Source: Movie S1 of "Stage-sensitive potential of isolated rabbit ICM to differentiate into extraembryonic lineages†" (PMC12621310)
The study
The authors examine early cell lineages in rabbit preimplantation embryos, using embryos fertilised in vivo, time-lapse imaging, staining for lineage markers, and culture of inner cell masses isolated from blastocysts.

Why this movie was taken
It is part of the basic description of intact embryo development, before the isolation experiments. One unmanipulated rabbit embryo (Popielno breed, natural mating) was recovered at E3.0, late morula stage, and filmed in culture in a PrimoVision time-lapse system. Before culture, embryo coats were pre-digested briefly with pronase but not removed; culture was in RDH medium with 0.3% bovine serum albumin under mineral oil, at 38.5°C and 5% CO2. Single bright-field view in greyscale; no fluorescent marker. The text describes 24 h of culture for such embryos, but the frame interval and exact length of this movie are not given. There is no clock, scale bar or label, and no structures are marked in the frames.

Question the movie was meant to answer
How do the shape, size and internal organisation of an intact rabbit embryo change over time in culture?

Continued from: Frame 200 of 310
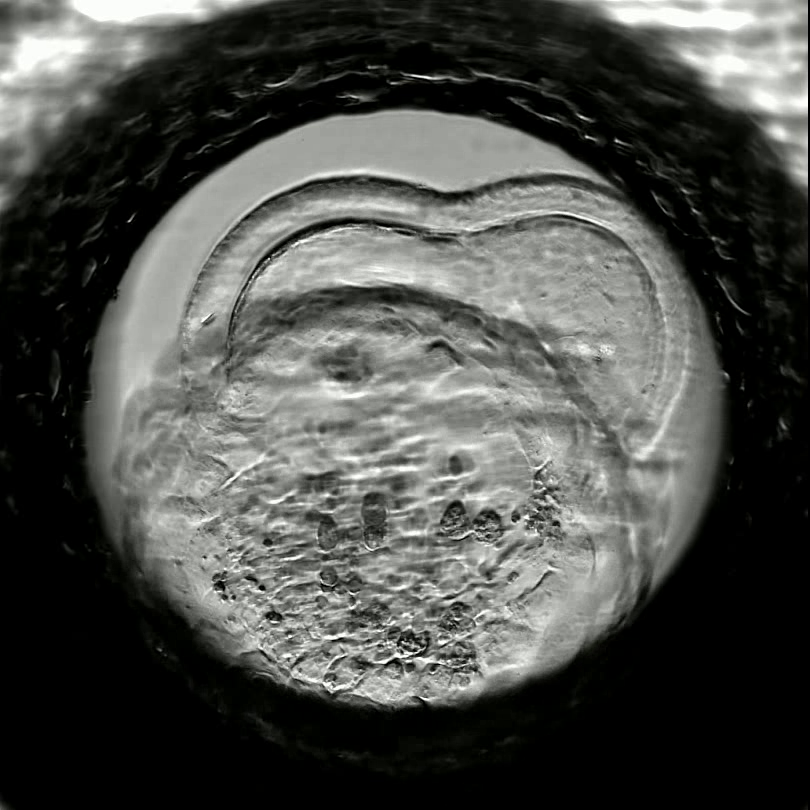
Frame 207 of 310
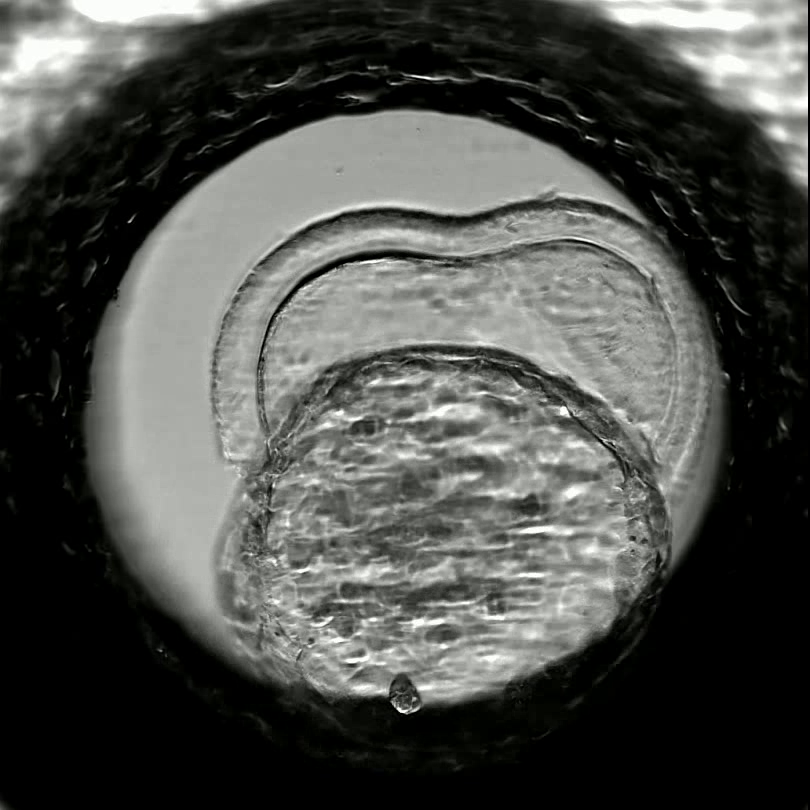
The blastocyst deflates twice with a short, partial refill between, so its trophectoderm can still trap fluid but holds it less steadily near peak size. It first shrinks abruptly within one frame, then regains a little size, then shrinks again at the end, finishing about a fifth narrower. Leakage between overstretched trophectoderm cells remains the likeliest cause, perhaps helped by cell contraction; no opening is visible. The wall thickens as tension falls but domes inward less than after the deep deflation.

The embryo draws back from the cap, whose rim springs inward after it, supporting elastic recoil. A translucent flap now stands off one flank below the rim, probably slack thin layer that shrank less than the embryo, though it could be out-of-focus wall.

Most rounded bodies fade at the first deflation, while a granular clump reappears at the far wall. This supports the earlier view that rolling or focal position governs which bodies are visible. The inner cell mass still cannot be identified; patches beneath the cap are too diffuse.

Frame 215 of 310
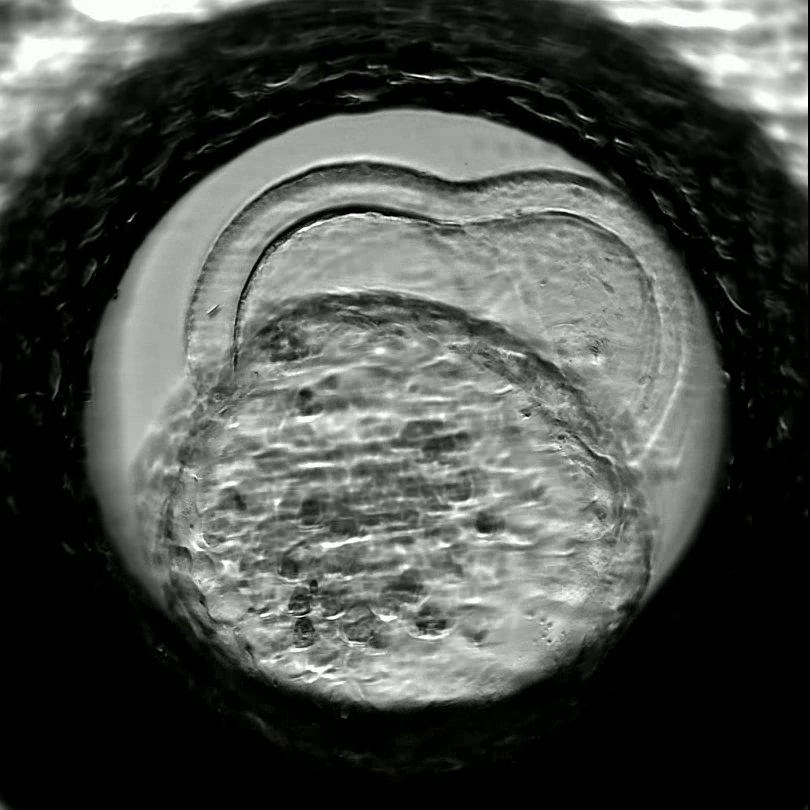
The blastocyst shrinks by almost another tenth in the first frame step, completing the deflation already under way, then refills steadily, so its trophectoderm has again sealed well enough for pumped fluid to build up. From its smallest point it widens by about a quarter, approaching its earlier peak. Its far end is still against the well, so growth pushes the near wall toward the cap, which is carried ahead and splays at its rim; the cap passively follows the embryo's volume.

The translucent flap disappears when the embryo is smallest and returns as it swells. Slack coat should do the opposite, so the flap is more likely out-of-focus embryo wall than the loose thin layer I favoured earlier.

At minimum size a dark clump appears outside the wall on the shoulder beneath the cap, then blends into a dark shoulder band. This favours surface material, perhaps extruded cells, for at least part of that thickening, and leaves the inner cell mass unidentified. The rounded bodies become distinct again with swelling, so they are probably reappearing, not newly shed.

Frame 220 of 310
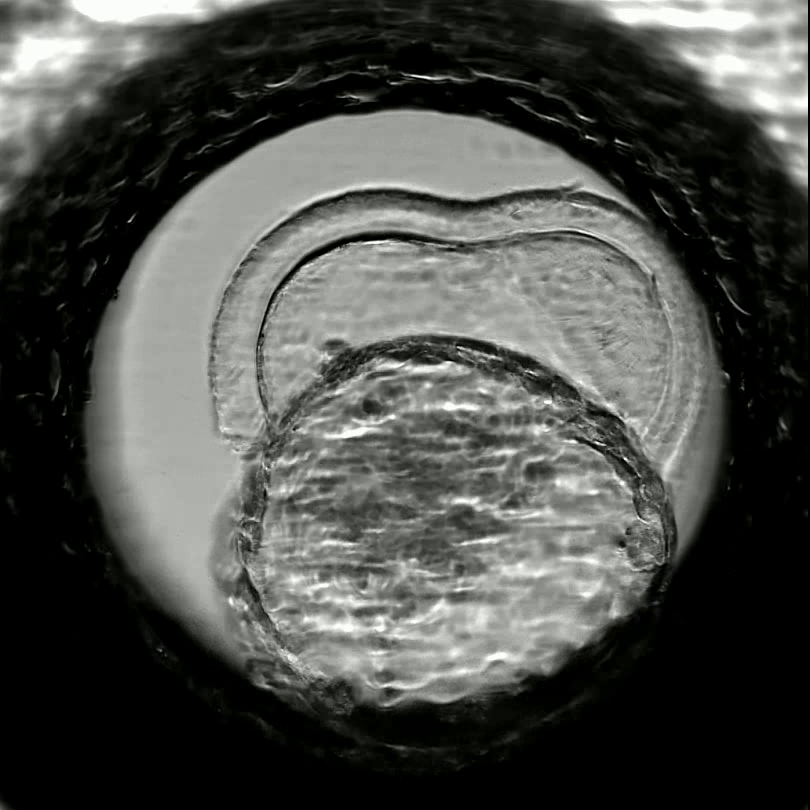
The blastocyst stalls near its earlier peak size, with only slight swelling midway, then deflates abruptly in the final frame step. Width and height each fall by about a tenth, roughly 30% of its volume if depth follows. Slow filling followed by sudden loss near a similar size suggests a tension limit: pumping stretches the trophectoderm until its contacts leak, then the drop in pressure lets them reseal. In mouse blastocysts, junctional failure under tension, sometimes linked to cell division, drives similar cycles; neither junctions nor divisions can be resolved here.

The wall thickens and darkens as tension falls, and the cap springs back after the shrinking embryo, its rim still touching one flank. The embryo also shifts within the well, so some rolling is likely.

Before the drop, rounded, cell-sized bodies sharpen and form a loose patch towards the far half, then fade again, consistent with the embryo's changing focal position. The shoulder clump again projects outside the wall, strengthening the case for surface material, perhaps extruded cells. The inner cell mass remains unidentified.

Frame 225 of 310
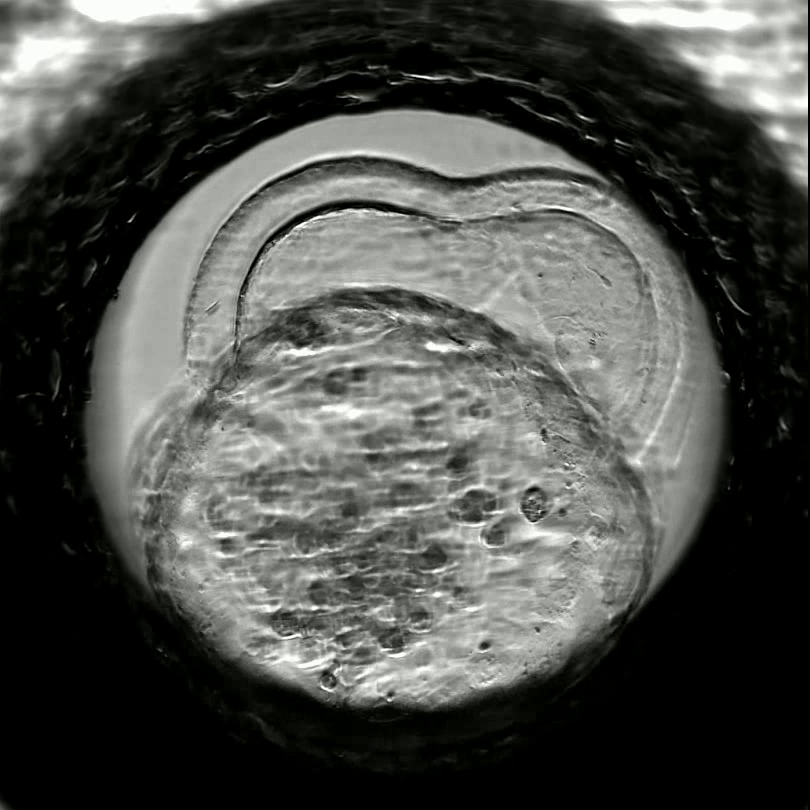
The blastocyst refills promptly after its abrupt loss, supporting the cycle in which falling pressure lets the trophectoderm reseal and retain pumped fluid again. It gains about 15% in both width and height, roughly half its volume if depth follows. Most of the widening comes in the first three steps, then slows, as expected if a slack wall fills easily and tension gradually builds; no new leak occurs here.

The growing embryo pushes the cap ahead and shifts its rim outward. The translucent edge along one flank stays outside the wall throughout and moves with it, so it still cannot be assigned to coat or out-of-focus trophectoderm.

The wall at the margin loses its sharp, thick outline while rounded, cell-sized bodies sharpen. One, near the granular clump, comes gradually into focus over several frames, favouring reappearance over new shedding. The shoulder clump merges with the outline early, then a dark patch lies just inside it: surface material seen overlapping the wall, or possibly inner cell mass.

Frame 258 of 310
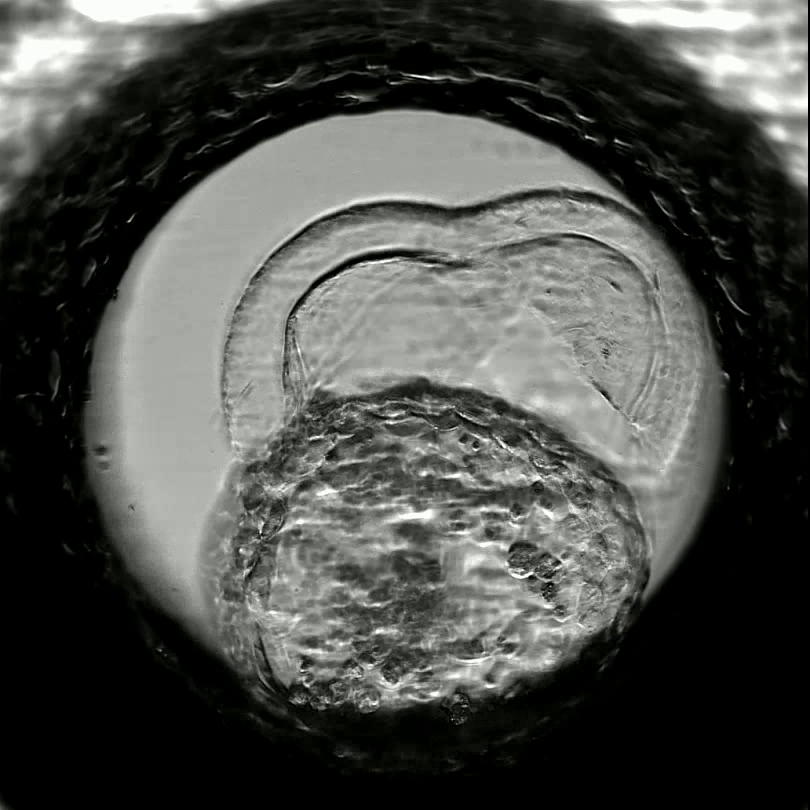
The blastocyst goes through three quick, small deflations, expands to its largest size so far, then collapses within the final frame step. The small losses come early in the interval; each takes one or two frames, costs roughly 5–10% of the width and is regained within a few frames. The embryo then swells to about two and a half times the width of the starting morula and holds there with only a slight dip before collapsing by nearly a fifth in width and about a quarter in height, roughly half its volume if depth follows. The trophectoderm still pumps effectively but cannot hold this stretch. Leakage followed by tissue recoil remains likely, though no breach is visible. Because the embryo leaks at smaller sizes and then holds a larger one for many frames, the tension limit I suggested is not a fixed size; the wall may have relaxed or gained cells.

At peak expansion, the embryo's margin overlaps the cap. After collapse, wall cells thicken and dome inward, and the cap springs back. A smooth translucent edge stands outside the sharp wall on one flank, again favouring a slack thin layer.

During expansion a cobbled patch of rounded cells appears, then many smaller bodies of varied size, probably on the lower wall as the focal position changes. The sizes suggest fragments or vesicles, possibly dying cells. The first patch could include inner cell mass, but its identity remains unproven.

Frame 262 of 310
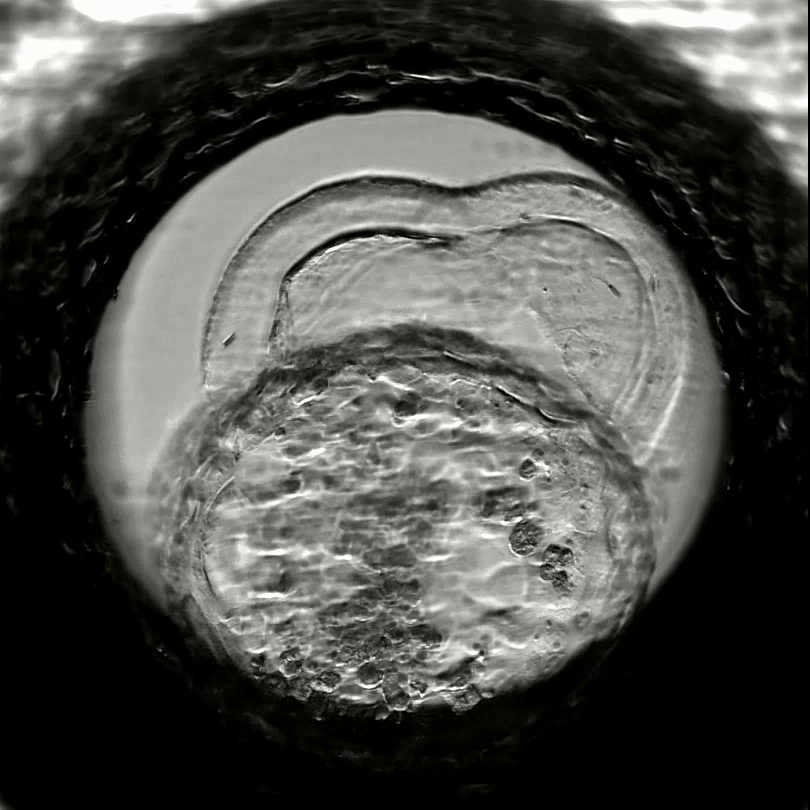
The blastocyst refills straight after its collapse, so the trophectoderm has again sealed well enough to hold pumped fluid. It gains roughly an eighth in width and somewhat more in height, perhaps 40–50% in volume if depth follows, with no new leak. The inward-doming wall cells flatten as tension returns, and the swelling embryo pushes the cap ahead and splays it.

The granular clump spreads into a loose row of separate cell-sized bodies. They may be carried apart by the stretching wall they rest on, although rolling or drifting could also separate them; their viability is unknown.

A dark central area resolves into a cobbled patch extending toward the far wall. A similar patch was visible before the collapse, so this is probably a lasting group of cells, possibly inner cell mass seen face-on, but overlapping wall cells could look the same. The translucent edge moves outward with the wall and the gap does not close as slack coat should, so my last note favoured a thin layer too strongly: out-of-focus trophectoderm is at least as likely.

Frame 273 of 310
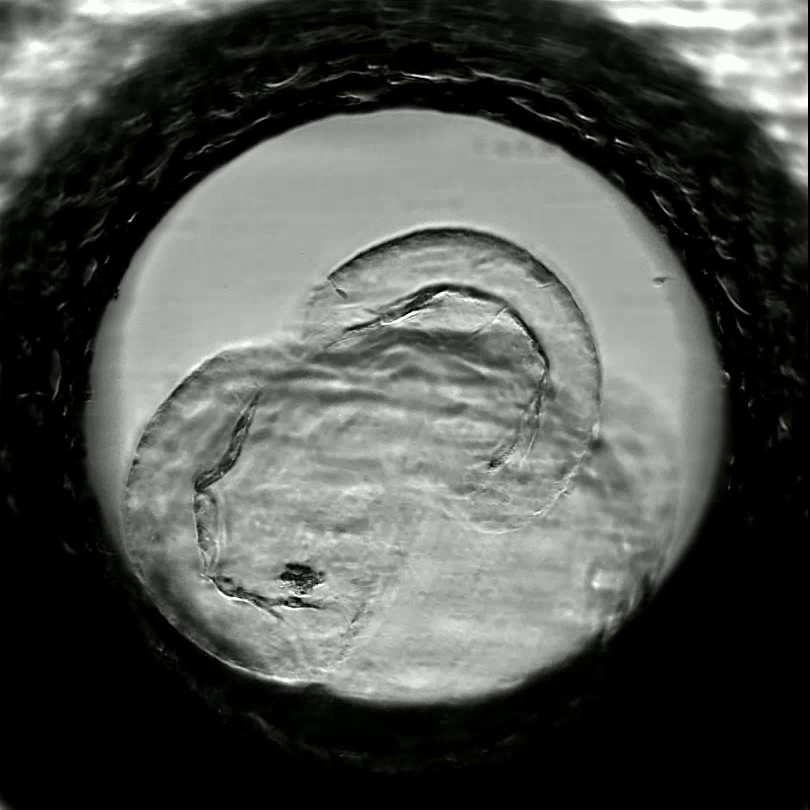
The blastocyst keeps swelling, and in the last steps it appears to slip out from under its thick cap. It expands, shrinks briefly and mildly midway, probably through another small leak, then refills. The cap first slides only slightly, then swings abruptly. Its two lobes now lie across the embryo, which looks broad and blurred and fills much of the well. Probably the growing embryo levered the cap aside within the confined well and rolled. The shell looks like a displaced coat and no longer holds the embryo, so escape from the thick coat is likely, but whether a thin layer remains is unclear.

Before this, the cobbled patch sharpens into a bounded field of small rounded cells through the refilling. This supports a lasting cell group, possibly inner cell mass face-on, though loosened or dying cells remain possible. It then vanishes from view, which rolling or the cap's new position explains better than sudden cell loss. A dark granular clump by the cap's inner face may be trapped debris or shed cells.

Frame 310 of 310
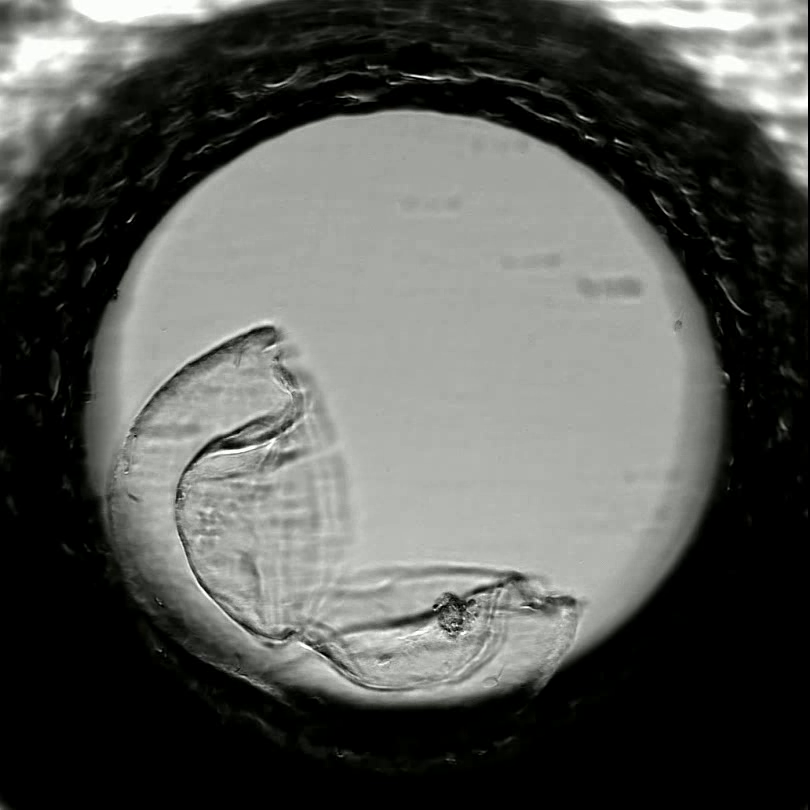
The blastocyst has left its thick coat behind and is no longer visible in the well, so the likely escape seen last time is now confirmed for this layer. It disappears in the first frame step of the interval. The empty coat then turns over once more in the next step, with no embryo in view, and comes to rest as a two-lobed shell. It holds no cavity or cell sheet, and the granular clump is far too small to be a collapsed embryo. The embryo had looked broad and blurred and nearly filled the well, so it had probably risen out of focus and slid or floated over the well's edge. The well itself does not shift at that moment, which makes handling of the dish less likely, but removal by hand or unseen disintegration cannot be excluded.

After settling, the shell makes no more cyclic movements; only one lobe's edge lifts and unfolds slowly before it becomes still. This fits the view that the embryo's swelling and shrinking had driven the coat's earlier back-and-forth. It stays bent at its notch, so recoil was incomplete. Faint translucent sheets beside the lobes may be coat rim or a shed inner layer, leaving it uncertain whether the embryo escaped bare. The clump stays with the coat, supporting shed cells or debris, not inner cell mass. The embryo's final size and organisation remain unknown.

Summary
The rabbit embryo turned from a compacted ball of cells into a fluid-filled blastocyst and escaped its thick coat. Times are frame numbers because the interval is unknown. By frame 23 the outer cells had smoothed against the coat. Between frames 24 and 63, lucent pockets opened around a dense core, and by frame 93 they had joined into one large blastocoel. The outer cells probably sealed together and pumped ions inward, with water following, as in other mammals.

At frame 60 the embryo abruptly bulged through an apparent weak spot in the coat, then slid gradually out of the remaining cap. From about frame 71 it repeatedly swelled and deflated, about seventeen times in all. Most losses took one or two frames: small ones at frames 73, 86, 96, 110, 136, 140 and 145, larger ones at 176 and 181, then at 201, 207–208, 220, 226, 231, 235, 258 (the second large collapse) and 267. Each time it refilled, so the trophectoderm could retain fluid again. The cap swung aside at frame 273; by frame 274 the embryo had left view, leaving an empty two-lobed shell.

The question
The movie answers this partly. Size and shape are clear: a round morula (frame 1) became an egg-shaped blastocyst (frame 63), then a rounder one nearly twice as wide as the morula (frame 109), and finally about two and a half times as wide (frames 240–257), in steps broken by the deflations. Cavity formation is also clear (frames 24–93): separate pockets became one cavity, with a dense mass beneath the cap.

That mass was probably inner cell mass. It spread after frame 96, lay as a crescent along one flank until about frame 165, and then could not be followed confidently; a cobbled patch seen between about frames 217 and 272 may be the same cells. Bright field cannot show lineage or junctions, escape from a thin inner layer is unproven, and frame 310 shows only the coat, so final organisation is unknown.

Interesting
Repeated sudden deflation followed by slower refilling suggests that tension opens trophectoderm contacts, which then reseal. The cycling is certain; the mechanism is moderately likely, since contraction could contribute. Losses occurred at many different sizes, so there is no single size limit. Live junction or membrane imaging with a fluorescent tracer in the cavity fluid could locate leaks, and myosin inhibition would test contraction.

The thick coat gave way at one region and recoiled as a folded cap. Elastic recoil is fairly certain, because the cap followed the embryo's volume and made no more back-and-forth movements once it had settled without it. In the rabbit uterus the zona disappears between days 3 and 4 beneath a mucin coat, and this does not happen in vitro [PMC6805156], so escape here may reflect pronase weakening and confinement by the well, not normal development. Comparing undigested and digested embryos in roomy wells, with coat-layer staining, would test this.

Rounded bodies appeared in or over the cavity from about frame 100, and a granular clump ended inside the empty coat. Some cells may have been shed or died, but I am unsure: focus and rolling changed which bodies were visible. Nuclear labelling, death dyes and three-dimensional live imaging could identify their origin and viability.

